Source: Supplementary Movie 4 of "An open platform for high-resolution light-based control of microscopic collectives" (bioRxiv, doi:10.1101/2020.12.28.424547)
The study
The authors built a low-cost device (the DOME) that images microscopic agents, tracks them and projects light patterns back onto them in a closed loop. They test it on live colonies of the swimming, light-sensitive green alga Volvox (species not given).

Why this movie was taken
It is a test of shining light on chosen individuals within a population. Colonies (stated as 350–500 µm across) swim in a 1.5 mm deep well. A uniform dim red light is projected off-axis, so colonies look red on black; the red is illumination, not a fluorescent marker. About half the colonies, chosen at random, are targeted: after every 10 frames (~2.5 s) each is lit for 2 frames (~0.5 s) with projected light, called cyan in the main text and blue in the movie legend. The rest get only the red background. In the related figure, targeted colonies carry white crosses; whether the movie shows these is unsure. Single panel. Acquisition was about 0.25 s per frame; no clock or scale bar is visible in the first and last frames. Magnification is probably 9X (about 12 µm per original camera pixel), but the movie's scale is unsure.

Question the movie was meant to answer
Does pulsed light affect the swimming of targeted colonies, compared with untargeted colonies in the same field?

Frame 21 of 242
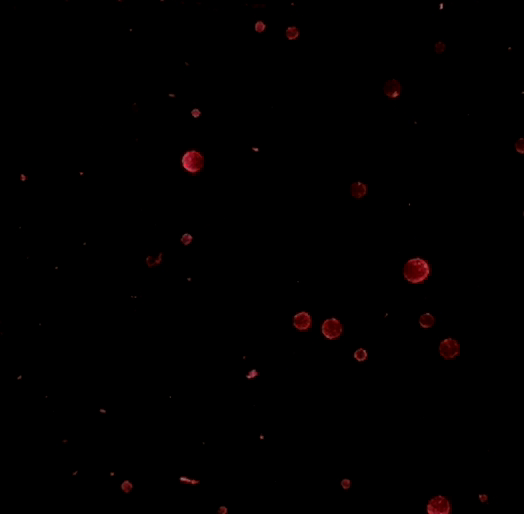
Each sphere is a Volvox colony: a single layer of small somatic cells set in the surface of a clear extracellular matrix, with reproductive cells or daughter colonies inside. In Volvox generally, each somatic cell beats two flagella toward the colony's rear, so the sphere swims forward while spinning about its axis. Eyespots sit next to the photoreceptors, and in Volvox rousseletii they shrink from the front to the rear, where cells are nearly blind (PMC2920248). Blue-green light opens channelrhodopsins, and the resulting ion influx alters, stops or even reverses the beat, mainly in front cells. The somatic cells have no central controller, so steering comes from many local responses as rotation sweeps each cell past the light. Dim red should barely excite these receptors, leaving the pulses as the main stimulus. The experiment asks whether half-second pulses change the swimming of the chosen colonies while their neighbours carry on.

Here the colonies are mostly intact and well separated, and none shows projected light, so this is an interval between pulses; one pulse struck about 2 s ago, and the two largest lit swimmers have already braked and recovered. Scattered red light picks out granular rims, consistent with the surface cell layer, around darker interiors. Diameters vary more than twofold, so young colonies are probably mixed with mature ones. One broken, curled outline may be a ruptured colony or an empty parental shell.

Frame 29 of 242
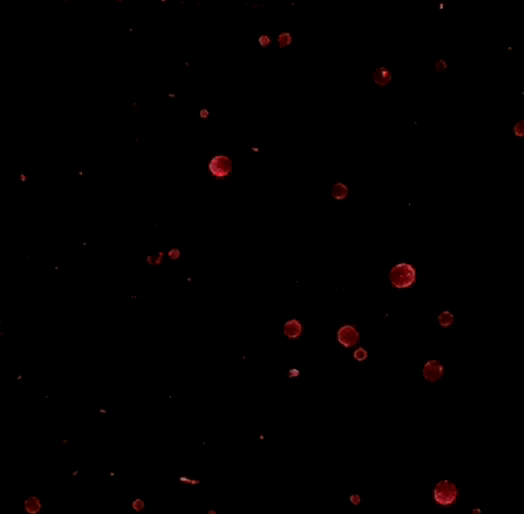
The light pulse, counted here as the first although one came about 2.75 s earlier, makes some targeted colonies brake, probably a photoshock response: channelrhodopsin currents briefly weaken or redirect the flagellar beat across much of the sphere at once. Eight colonies are lit. The largest was moving steadily, stops during the pulse and is still parked about 0.75 s after the light goes off. The next largest, further left, drops to about a third of its speed, then returns to its earlier speed and roughly its earlier heading. One of the lit central pair slows to about half and recovers likewise, while its partner changes less. Unlit colonies nearby keep gliding through the pulse, which argues against bulk flow or a shared disturbance.

The unequal responses could reflect age, rotation phase or dose; the slowed central colony is only partly lit late in the pulse. The smallest lit colony in that group was already stationary, so it cannot show braking. In Volvox generally, flagellar responses adapt over seconds, so the largest colony may yet restart. One pulse cannot separate photoshock from chance pauses.

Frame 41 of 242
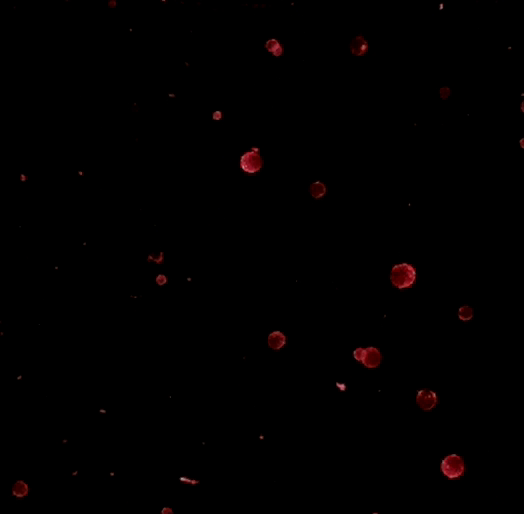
A second pulse again slows targeted colonies, and this repetition makes chance pauses a weaker explanation. The lit large colony near the lower edge and the lit left-hand colony of the central group both swim steadily, slow to half or less around the pulse, then regain speed over about a second. The central one keeps its heading; the lower one bends by roughly 40 degrees, from upward to up and rightward, as it speeds up. That fits a brief loss of flagellar thrust followed by adaptation, perhaps with some steering. Most unlit colonies nearby show no such dip. One slows gently as it turns, but it began before the light.

Recovery is uneven. The lit colony that recovered after the first pulse now halts and stays put for about 1.5 s, but its edge has reached a stationary particle, so contact may contribute. The largest colony has not moved for the full 3 s, too long for a brief photoshock alone. It may be held at a well surface, or pointing its thrust along the viewing axis.

The larger central colony slides across its small stationary neighbour without displacing it, so they probably lie at different depths.

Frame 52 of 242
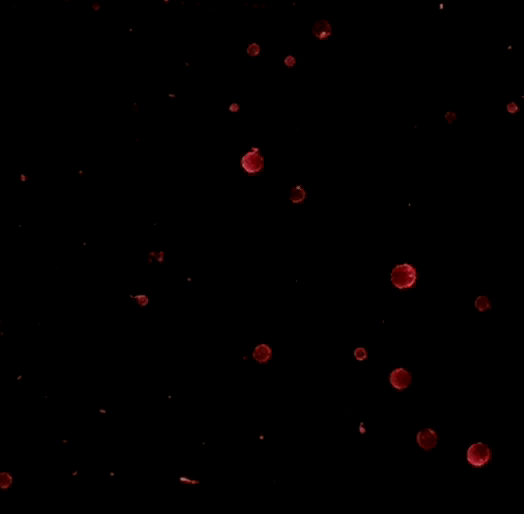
A third pulse brakes some lit colonies again, strengthening the link between direct illumination and lost flagellar thrust. The lit colonies near the lower-right corner and the right edge, and the left-hand one of the central group, drop to about half speed or less around the pulse, then recover within about a second along similar headings. The larger central colony slows only slightly, and the small upper lit colony shows no clear dip. The right-edge colony is just as small as that one yet brakes hard, so sensitivity varies for reasons other than size alone.

The lower-left colony is a useful near miss: scattered light shows most of its beam falling behind it, and it keeps swimming. That argues that light must reach the somatic cells themselves.

The largest colony and the one touching a particle stay put through and after the pulse, so continuous stalling probably reflects trapping or adhesion more than photoshock. A small irregular body travels at about twice the typical colony speed, bending and changing outline, while nearby specks stay fixed. It may be a colony fragment that retains beating somatic cells, or a different small swimmer altogether.

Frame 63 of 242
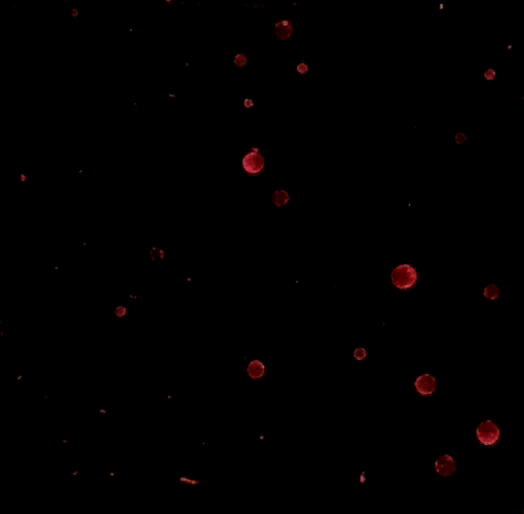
A fourth pulse brakes colonies again, including two clipped by a neighbour's beam, so the response follows light landing on cells more than which colony was chosen. Near the lower-right corner, a colony struck mainly along the flank facing its lit neighbour loses most of its speed, then regains it within about a second on a slightly altered heading. The one below the particle-bound colony stalls likewise. Partial illumination may weaken beating on only some cells, reducing thrust and perhaps steering the sphere, though the small turn could be chance.

Fully lit swimmers near the right edge and lower-right corner also brake hard and recover; the small upper lit colony again lacks a clear dip. Unlit colonies and the travelling fragment continue through the pulse.

The uppermost large, unlit colony visibly spins as it swims: its bright patch crosses from one flank to the other, suggesting about half a turn in 2.75 s. The parked colonies remain parked.

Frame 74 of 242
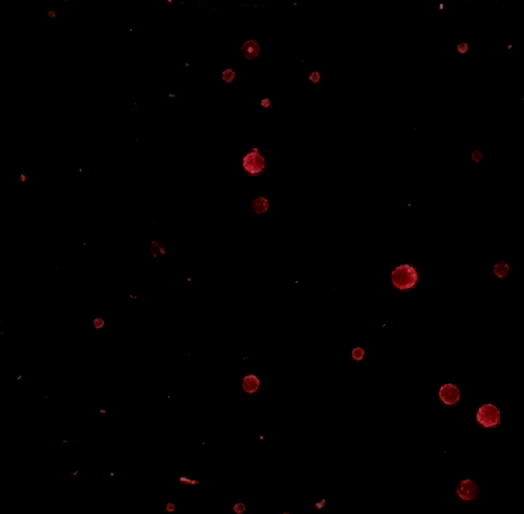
A fifth pulse again cuts thrust in most moving lit colonies, but they recover at different rates. The upper-right colony drops to less than half speed, then swims at full speed within about half a second. The colony below the particle-bound one and the lit colony left of the lower centre recover more gradually, keeping their headings. The large lower-right colony is still at about half speed a second later, perhaps because its photoreceptors or flagella adapt more slowly. Unlit colonies near the right edge and left side cruise through.

The lowest right-hand colony, clipped on one flank, slows and curves from mainly downward to sideways, toward the lit side. Weaker beating there would produce such a turn, as in Volvox phototaxis generally, but one example could be chance.

The travelling fragment also catches projected light, yet does not slow. That weakens the earlier suggestion that it retains normally light-sensitive somatic cells; drift or another swimmer remains possible.

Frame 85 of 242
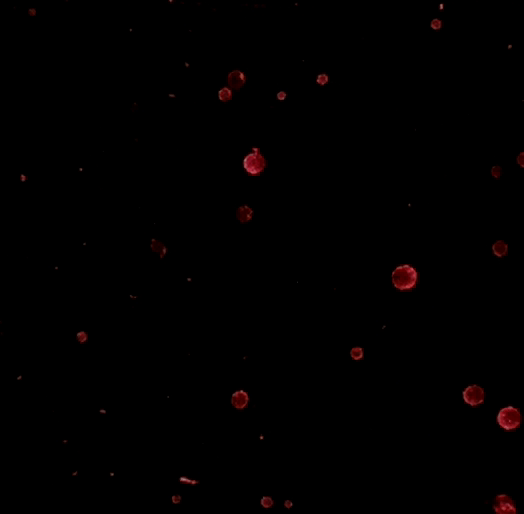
A sixth pulse cuts swimming thrust again, with no obvious habituation in most responders. At this size viscous drag stops a colony almost at once, so its speed closely follows flagellar thrust, and the roughly one-second climb back probably reflects the flagellar beat recovering. The upper-right colony falls to about a fifth of its speed at its slowest, and the lower-centre colony and the one below the particle-bound colony to roughly half or less. Of the two lower-right neighbours, the smaller drops to about 60% and the larger slows only modestly. All regain speed on similar headings, suggesting a fairly even loss of thrust. The large lower-right colony now keeps pace with its neighbour, so its earlier slow recovery is not a fixed trait.

The uppermost colony, clipped on its lower flank, slows only modestly and keeps spinning, consistent with fewer cells being stimulated. Its fully lit small neighbour again shows no dip, so light delivery alone does not predict the response. Unlit colonies at the right and left keep swimming steadily, and the parked colonies stay put.

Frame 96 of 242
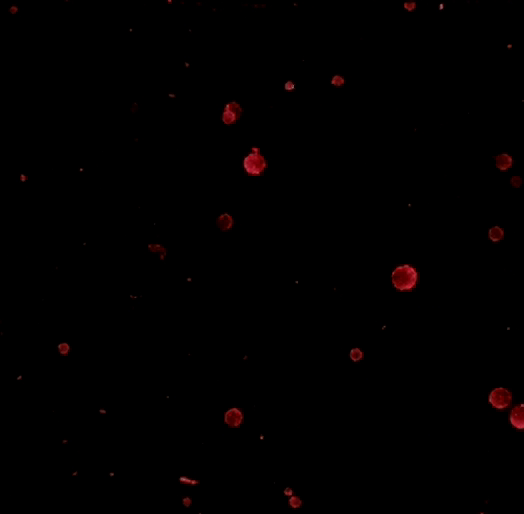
A seventh pulse again weakens flagellar thrust in the moving lit colonies, so about 17 s of pulses has not abolished the response. The lower-centre colony is clearest: it swims steadily, drops to roughly a quarter of its speed, then is near full speed about a second later on the same heading. The large lower-right and upper-right colonies fall to about half or less and recover. Both seem to begin slowing just before light is visible, so ordinary speed variation or projector–camera lag may contribute. The colony below the particle-bound one slows although the beam covers only part of it.

The overlapping upper pair gets no light this time, perhaps because tracking merged them, and both keep swimming without a dip. One unlit colony near the right edge slows gradually without rebounding; tilt or changing depth could explain that. The diagnostic signature is therefore the brief dip and recovery, rather than slowing alone. The parked colonies have not moved.

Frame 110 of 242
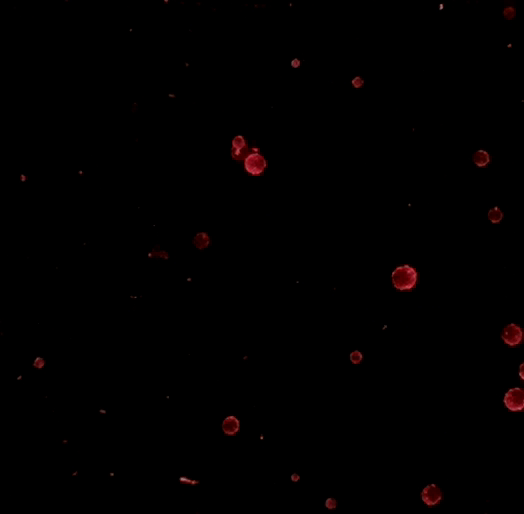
An eighth pulse again reduces flagellar thrust, and one colony now serves as its own control. The swimmer below the particle-bound colony, which stalled under earlier light, has moved clear of the beam and keeps a nearly constant speed and heading. This ties its earlier stalls to light reaching its cells, not to an intrinsic rhythm.

The two large lower-right colonies now overlap and are cut by the edge of the field, so their speeds are hard to read. The smaller one advances at roughly half its earlier speed under the light before leaving. The larger one, already slow, turns from rightward to upward. That turn comes as the two converge, so flow or contact between them may matter more than light.

The lower-centre colony breaks its pattern of quick recovery: it slows, stops and barely moves for about 2 s. Prolonged inhibition is possible, but so is tilting its thrust along the viewing axis or meeting a surface.

The overlapping upper pair, partly lit, dips only modestly, and its larger member slides past the smaller, probably at another depth. Unlit swimmers continue steadily.

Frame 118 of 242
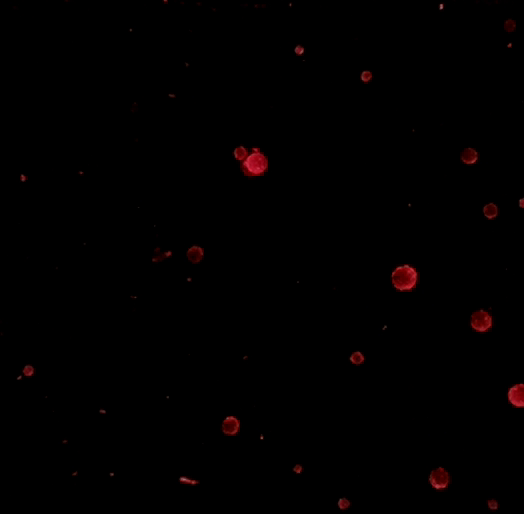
A ninth pulse weakens flagellar thrust again, though fewer colonies show a clear dip. The lit colony near the bottom right falls to roughly half speed around the pulse, then regains full speed within about a second while curving upward by some 30 degrees, so a steering effect or an ordinary turn may be mixed in. The large lit colony at the right edge barely advances until about a second after the light, but it was already slow beforehand, so the pulse may not explain the whole pause. Its similarly large unlit neighbour swims steadily away, which again argues against a shared flow. The small bottom colony, partly lit, slows to about two-thirds without a clear rebound, and the top-right one dips little.

The stopped lower-centre colony stays put for another 2 s. Such a long stop now makes surface contact or tilted thrust more likely than slow photoshock recovery, as with the parked colonies.

The larger member of the overlapping pair slides largely behind the particle-bound colony without displacing it, so it probably swims at another depth.

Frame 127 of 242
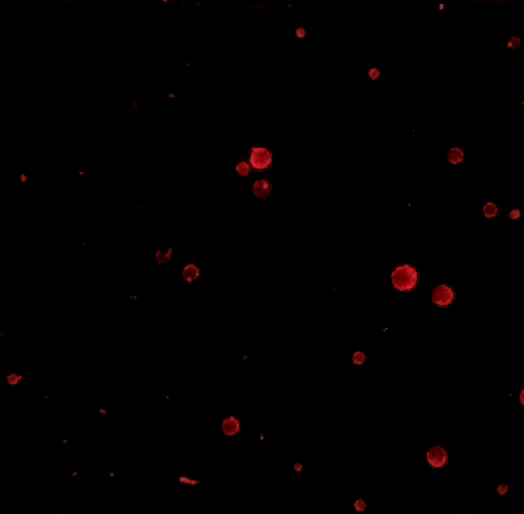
A tenth pulse, about 25 s into the pulse series, still weakens flagellar thrust, and two neighbours lit together respond differently. The larger member of the former overlapping pair emerges from behind the particle-bound colony, drops to roughly a third of its speed under full light, then largely recovers within about 0.75 s on the same heading. It dipped only modestly when partly lit and not at all when unlit, so its response probably depends on how many somatic cells are stimulated. Its small companion keeps a steady pace through the same pulse, as before, so its cells may be less sensitive, perhaps because of age.

The lit lower-right colony slows to about half speed and recovers, while the bottom one changes little. The large unlit colony cruises past the parked largest one without a dip.

The particle-bound colony creeps slightly away from the departing swimmer, so it is not rigidly stuck; flow or contact could nudge it. The lower-centre colony remains parked.

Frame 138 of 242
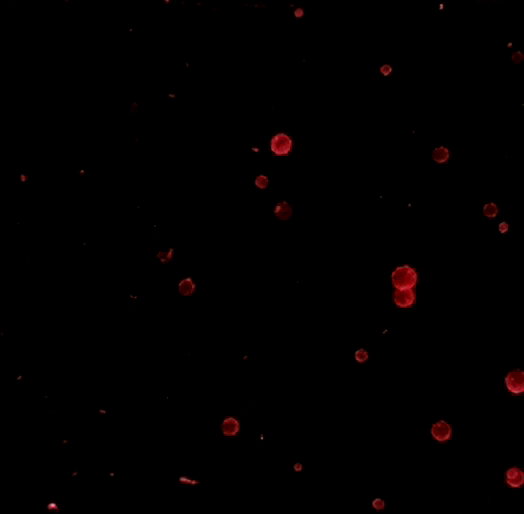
An eleventh pulse weakens flagellar thrust again, this time in a large colony that had cruised unlit through the previous one. It slides against the parked largest colony, is lit with it, and drops to about a fifth of its speed before partly recovering. Its overlap began before the light with little slowing, and it regains speed while still overlapping, so light explains the dip better than contact. Its path curves around the parked colony's edge, suggesting that the two touch.

The larger member of the former pair dips to about 40% and recovers, and the lower-right one halves its speed. Its small companion, lit on one flank, and the small bottom colony, fully lit, keep their pace. Smaller, possibly younger, colonies may respond more weakly.

The particle-bound colony now pulls free and swims off steadily, unlit, leaving the particle behind. Its nudge was therefore the start of escape, and its long stop probably reflected adhesion rather than lasting flagellar inhibition.

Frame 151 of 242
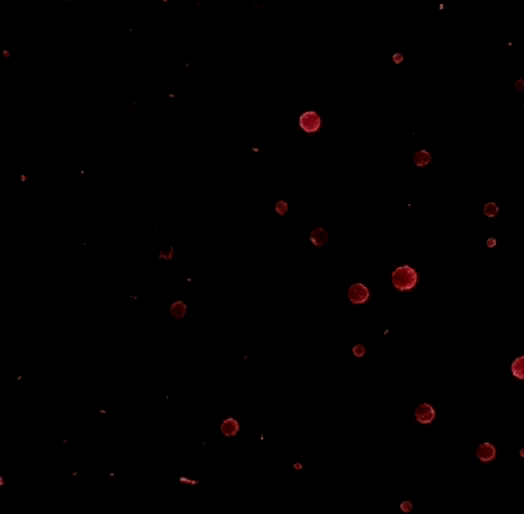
A twelfth pulse weakens flagellar thrust again, and the colony that slid along the parked largest one now gives a cleaner test. It is clear of that neighbour when both are lit, yet falls to about a quarter of its speed, then is back at full pace within about a second on nearly the same heading. Contact cannot explain this dip, which supports the earlier reading. The lit lower-right colony slows less, to roughly 60%, and recovers. The small bottom colony dips too, to about two-thirds, then rebounds, so it is a weak responder but not an unresponsive one.

The large right-edge colony swims upward until the pulse, then stays put for about 1.5 s. Prolonged inhibition, tilted thrust or surface contact could each explain that.

Near the lower-right corner, a small colony separates from a larger one that had overlapped it. This resembles daughter release, but the larger sphere stays intact, so crossing at different depths is likelier. That unlit larger colony slows gradually without rebounding, unlike a light response. Several other unlit colonies keep swimming.

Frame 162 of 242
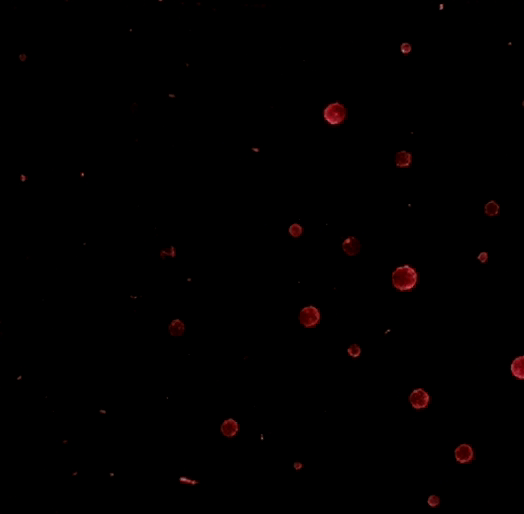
A thirteenth pulse gives a strong self-control and also an unlit exception. The colony that had slid along the parked largest one fell to a quarter of its speed when lit in the previous pulse. Unlit now, it passes through with at most a slight change in pace, so its flagella keep up their thrust when its own cells receive no light.

Among the lit swimmers, the lower-right colony, already slowing, nearly stops and recovers only weakly over the next second. The spinning colony left of the largest dips to roughly 60% and rebounds, while the small bottom one again dips mildly, to about 70%, and recovers.

The large upper-central colony, although unlit, drops to about 40% and recovers on a more upward heading. It began slowing before the pulse, so a spontaneous turn or tilt is likelier. This corrects my earlier view: a brief dip and recovery is not diagnostic without illumination and matched timing.

The right-edge colony remains parked, making prolonged photoshock less likely.

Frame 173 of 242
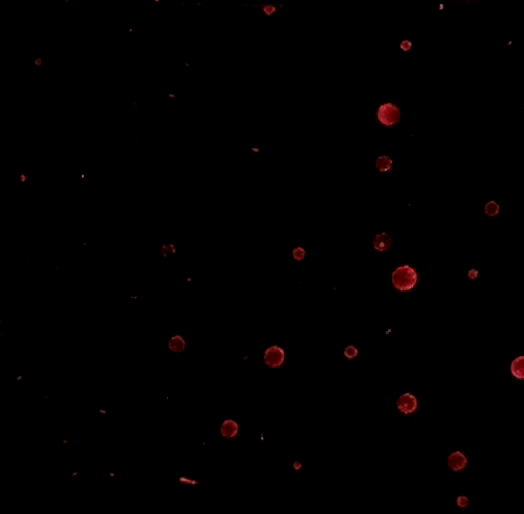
A fourteenth pulse, about 35 s into the series, still briefly weakens flagellar thrust, so the response persists. The lit colony at the lower left gives the clearest example: it swims steadily, almost stops for about 0.5 s after the light, then regains its pace on the same heading. Only faint projected light shows on it, so even a weak dose may be enough. The lit lower-right colony, just getting under way again, checks briefly and then keeps speeding up. The small bottom colony dips to about 70% and is speeding up again a second later.

Most unlit swimmers hold their pace. The large colony below and left of the largest curves downward without braking, and the upper-central one curves rightward at steady speed, so turning does not require a pulse.

The spinning colony complicates this: though unlit, it drops to roughly 60% as it nears the lit, parked largest colony. Scattered light or flow around that neighbour could contribute, but its similar dip in the previous pulse can no longer be confidently credited to light.

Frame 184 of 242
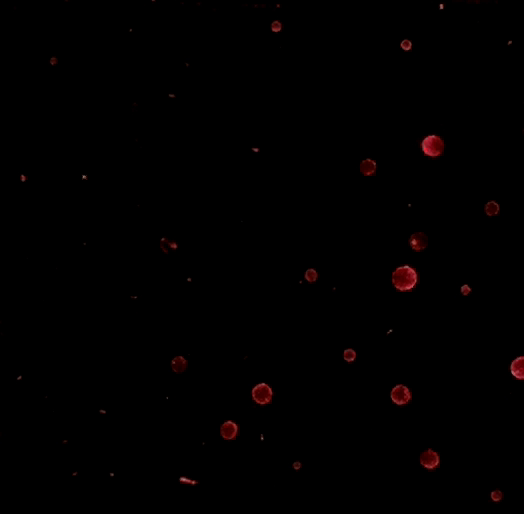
A fifteenth pulse still weakens flagellar thrust, but only one colony shows it strongly, because few of the seven lit are swimming freely. The lower-left colony that nearly stopped last time swims steadily downward, stalls around the pulse, then is back at full pace about a second later on the same heading. A repeat in the same colony makes chance less likely. The small bottom colony dips to about two-thirds and rebounds, and the lit lower-right one was already slowing and does not rebound.

The spinning colony now passes directly above the lit largest one with light grazing its lower rim, yet keeps close to its usual pace. That weakens my suggestion that scattered light caused its earlier dip.

The large unlit colony left of centre slows to about half speed, starting before the pulse and without rebounding, perhaps through tilt or approach to its parked neighbour. Two unlit colonies on the right also stay parked, so long stops do not require pulses.

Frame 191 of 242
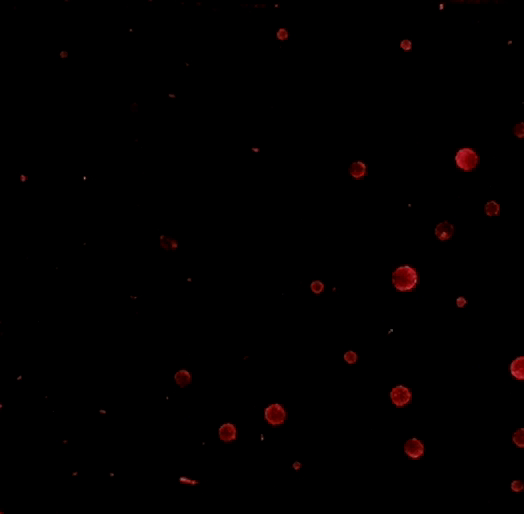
A sixteenth pulse, about 40 s into the series, again weakens flagellar thrust, although five of the eight lit colonies were already parked and cannot show it. The lower-left colony swims steadily, then stalls under the light for a third consecutive pulse. By the second lit frame the light only grazes its rim, yet it stays stopped after the pulse, so the effect on beating outlasts most of the exposure.

The lower-right colony is lit only on the leading side facing its lit neighbour, probably by that neighbour's spill. It keeps its pace into the pulse, then almost stops without turning, so stimulating part of the cell layer can be enough. The small corner colony falls to roughly 60%. The interval ends just after the pulse, so recovery is not yet testable.

The large unlit colony beside the parked lower-centre one cruises past at constant speed, as does the one at upper right. The spinning colony, also unlit, slows only slightly as its bright patch keeps rotating.

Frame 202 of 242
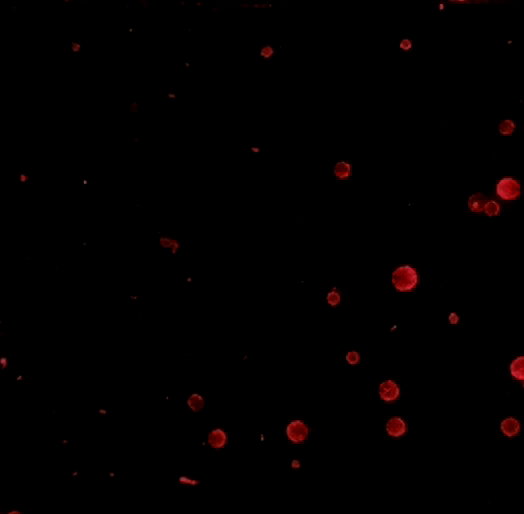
A seventeenth pulse, about 44 s into the series, again weakens flagellar thrust, while the colonies braked last time have already resumed swimming. The lower of the two neighbouring lit colonies at lower right swims steadily along its heading, then drops to roughly 40% of its speed as the light ends. The colonies at the upper-right edge and nearest the lower-right corner almost stop. The interval closes there, so their recovery is not yet testable.

The lit lower-centre colony, stationary for about 22 s and through seven fully parked pulses, has freed itself and swum slowly away, and it too brakes under this light. Its long stop was therefore not lasting damage, and its photoresponse survived it; a loosened surface contact or a change of tilt is the likelier reason it restarted.

The lower-left colony that appears to be the one stalled by three consecutive pulses is now unlit, and it moves through at nearly constant speed. That makes it another self-control, and its renewed swimming shows that the repeated stalls left no lasting loss of thrust.

The large unlit colony at upper right and the spinning colony also keep their pace, the latter even as it begins to slide over a parked neighbour. The upper-central and large lower-centre unlit swimmers curve without braking, so these turns need no pulse.

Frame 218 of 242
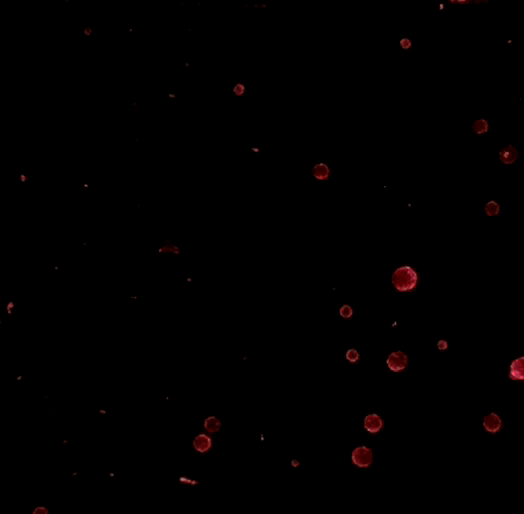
An eighteenth pulse, about 47 s into the series, again weakens flagellar thrust, and the recoveries left open last time can now be seen. The lower-right corner colony, nearly stopped by the seventeenth pulse, gradually resumes swimming, stalls for about 0.5 s under the new light, then climbs back to at least its earlier speed within another second while curving upward. The upper-right colony also resumes, dips and recovers. Such repeated cycles suggest that the flagellar beat is briefly inhibited, without lasting impairment.

The lower of the two lower-right neighbours is less clear: it was slowing before the light, nearly stops, then regains only part of its pace. The upper one, lit on its lower side, barely slows but veers from up-left to up-right. Uneven thrust could contribute, though the turn seems to begin before the pulse.

The large unlit lower-centre colony swims steadily throughout. The spinning colony does not: with no light visible on it but a lit neighbour on either side, it drops to roughly 60% for about 0.75 s in step with the pulse, then recovers fully. Stray light below what the camera shows, or flow from its neighbours, could do this, so the effect is not perfectly confined to visibly lit cells.

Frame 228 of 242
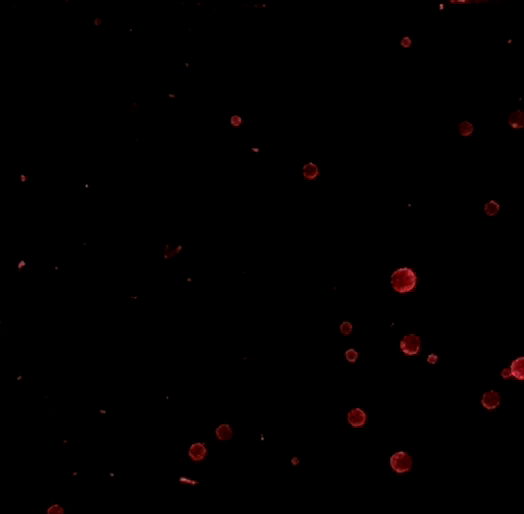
A nineteenth pulse, nearly 50 s into the series, still briefly weakens flagellar thrust. The lower-right corner colony drops to about half speed around the light, then is back to at least its earlier pace within about a second, while its path bends from up-left to up-right. The colony below the parked largest one also dips and recovers, climbing along nearly the same heading. The lit upper-right swimmer slows similarly but regains only part of its pace, so recovery again varies.

Unlit neighbours give a mixed control. A small colony passes right beside the lit one below the largest without slowing, so any shared flow or light spill there was too weak to brake it, and the large unlit bottom colony also cruises through. The spinning colony at the upper-right edge slows gradually and does not rebound, unlike a pulse response. At lower left, an untargeted swimmer beside a lit colony dips to about half and recovers; it brightens faintly during the pulse, so spill light may have reached it.

A small sphere emerges from behind the parked right-edge colony, which stays intact; crossing at another depth seems likelier than daughter release, though this view cannot settle it.

